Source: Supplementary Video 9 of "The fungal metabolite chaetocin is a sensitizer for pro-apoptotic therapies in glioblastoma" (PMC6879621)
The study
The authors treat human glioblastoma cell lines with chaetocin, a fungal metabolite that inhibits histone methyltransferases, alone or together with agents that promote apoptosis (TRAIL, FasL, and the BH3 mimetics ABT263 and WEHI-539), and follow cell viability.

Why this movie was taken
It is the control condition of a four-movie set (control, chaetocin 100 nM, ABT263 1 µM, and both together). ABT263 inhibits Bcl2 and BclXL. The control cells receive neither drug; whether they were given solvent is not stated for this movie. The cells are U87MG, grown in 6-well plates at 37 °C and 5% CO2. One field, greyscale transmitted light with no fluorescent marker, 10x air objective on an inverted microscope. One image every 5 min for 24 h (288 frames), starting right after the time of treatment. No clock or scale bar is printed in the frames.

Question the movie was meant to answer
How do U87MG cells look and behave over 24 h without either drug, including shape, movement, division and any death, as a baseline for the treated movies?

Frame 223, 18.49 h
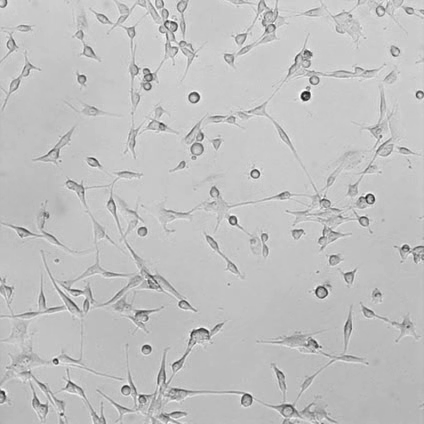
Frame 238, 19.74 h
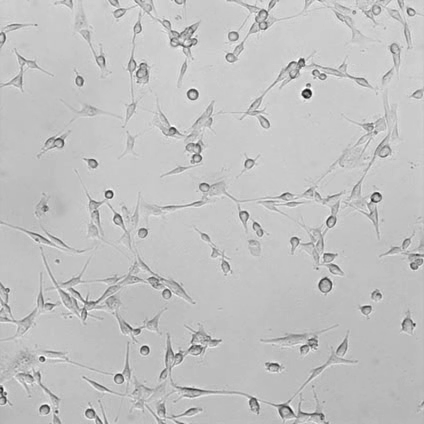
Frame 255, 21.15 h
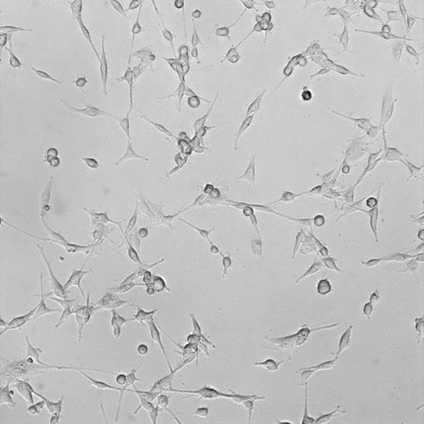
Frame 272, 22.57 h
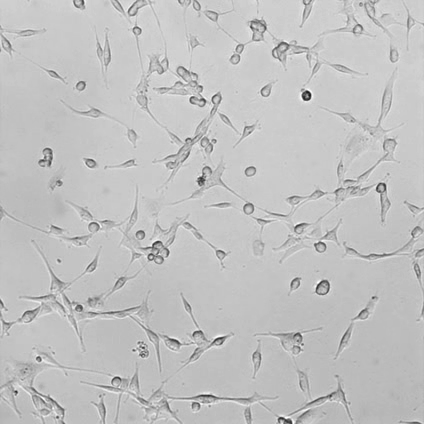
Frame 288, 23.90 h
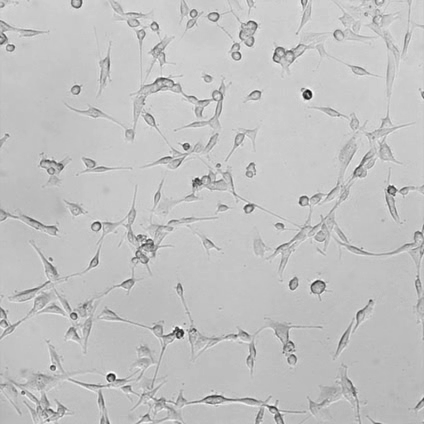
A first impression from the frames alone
A second cell rounds, fully re-spreads, rounds again and then probably divides. This cell rounds by about 17.57 h, grows processes from 18.65 h and is thin and triangular at 21.15 h. It is a sphere again by 21.40 h, blebs by 23.48 h and is two small touching bodies at 23.90 h. My notes first withdrew the suggestion of mitosis and later recorded a division without linking the two. With the cell above, this suggests a pattern: an abortive rounding bout a few hours before the productive one. If general, undivided rounding in these cells could predict later division and would not be only adhesion noise. Two cells are too few to claim that.

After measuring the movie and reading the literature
Cell rounds, flattens, rounds again, probably divides
One untreated brain tumour cell balled up for about an hour, flattened completely, then balled up again and two hours later probably split in two; only 1 of 10 other cells followed after such balling-up divided in the next hours, so it is not shown to foretell division.

The test that would decide the predictive claim, a blind tracked cohort with a cell-cycle marker, could not be run; the partial counts available do not support it.

The cell history itself is real (1 cell). A spindle-shaped U87MG cell pulls in its processes and is a sphere from about frame 210 to 222. It grows new processes, is a thin triangle by 250, and retracts again within two frames at 257-258. The second sphere lasts 25 frames. At 283 it bursts into blebs, at 284 the blebs lie in two clusters, and by 288 there are two touching bodies. The path is continuous and isolated, so a swap is excluded, and no splice or large drift explains it.

The end is probably division. Four reference events with the same blebbing (main 99; Video 13 events 16, 29, 39) end as respreading daughters, while one clear death stayed dark for over three hours. Against this, the round phase is long, two other bleb storms (54, 93) have unclear fate, and the movie stops 25 minutes after the split.

Does the first rounding announce the second? Following undivided rounded cells forward, and leaving out those chosen by outcome, about 1 of 10 divided: 0 of 6 in this movie, 1 of 4 in Video 13. One of those cells rounded about five times without dividing. Looking back from clear divisions here, 0 of 6 had a complete earlier sphere-and-flatten episode, though two had been partly rounded. Against my reading, one Video 13 division repeats the target's sequence closely (sphere 131-135, spindle, sphere 164, split 182), another does so loosely, a third contracted briefly beforehand, and three crowded main-movie cells (113, 31, 81) had earlier round forms that I could not verify. Counting the outcome-selected cells gives 3 of about 12, p 0.076 against an assumed, unmeasured base rate. A moderate effect is therefore not excluded. Counts were made by eye and not blind.

The simplest reading is that these weakly attached cells often retract and respread, and this one entered mitosis about three hours after such an episode. Cause and cell-cycle stage are untested. Reversible interphase rounding after induced de-adhesion is known (PMC10165398), and adhesion complexes are lost in G2 hours before mitosis (PMC6122981). What remains new is only the spontaneous sequence in these two control movies. The source text passages, Fig. 3 and supplement text report death timing and cell numbers only; other figures were not viewed.

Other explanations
(a) Premitotic link: late-G2 adhesion loss causes an early reversible rounding. About 18%. For: the target, one close and one loose Video 13 case; if both outcome-selected cells are counted, 3 of about 12 divided, which against an assumed 8.5% per 6 h gives p 0.076. Against: without them 1 of 10, which is no excess (p about 0.55-0.66 for 1 or more in 9-12); 0 of 6 in the main-movie back-tracks; one cell with about five bouts and no division. The base rate is inferred from about 140% cell number at 24 h in Fig. 3H, not measured here. The sample is too small to exclude a moderate effect.
(b) The last event is death or failed cytokinesis. About 15%, not exclusive of the others. For: intense blebbing; 25 round frames against about 8-16 for many clear divisions (though Video 13 #16 also took 25 and main #46 and #134 took 21); no respreading seen; main #54 and #93 have similar storms without clear paired daughters, so a storm alone does not prove division. Against: two clusters at 284, smoothing within 25 min, no lasting darkening.
(c) First bout was a mitosis that reversed. About 3%; untestable without a marker.
(d) Cell swap. Below 1%, excluded by the track.

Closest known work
Nearest: PMC10165398 (opened, passages). Interphase cells round actively after partial de-adhesion, resembling mitotic rounding, and can respread. Same: reversible non-mitotic rounding. Differs: induced by Accutase or EDTA, not spontaneous; no link to later division.
PMC6122981 (opened, passages): adhesion complexes are lost in G2, several hours before mitosis. Same: a possible mechanism. Differs: passages read do not report full rounding and respreading before division.
PMC8306299 (opened, passages): control U251 glioblastoma cells take about 50 min from round-up to chromosome segregation. Differs: other line; nothing on earlier undivided rounding.
PMC8490981, PMC8065111: abstracts only, background on cortex changes in anaphase.
Left as new: only the spontaneous single-cell sequence itself, in unmarked U87MG cells. The searches found no report of it.

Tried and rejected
Cell swap (rejected). Splice or drift (rejected). Death as end state (less likely). A ring template from the main movie gave only 1 and 7 tracks in two other movies because their optics differ; this near-null was discarded and replaced by a blob detector that recovers both target bouts (212-226, 258-282) and gives 54 tracks in Video 13.
Needed but not run: a blind, complete tracked cohort with a measured base rate; verification of #113, #31 and #81; any G2/M marker (none exists); tracking in Videos 1 and 12. The call limit was reached.
Excluded from the forward count: #7, #29, #36, #49, #51, #62, #73 (lost, at the edge or in crowds), late tracks (#130, #131, #136, Video 13 #47), and Video 13 #13, which divided after long rounding without fully respreading. My first report listed #90 and #93 among clear divisions; neither shows unambiguous paired daughters, so both are dropped. It also quoted p 0.1-0.3 for an imprecise count; corrected above.

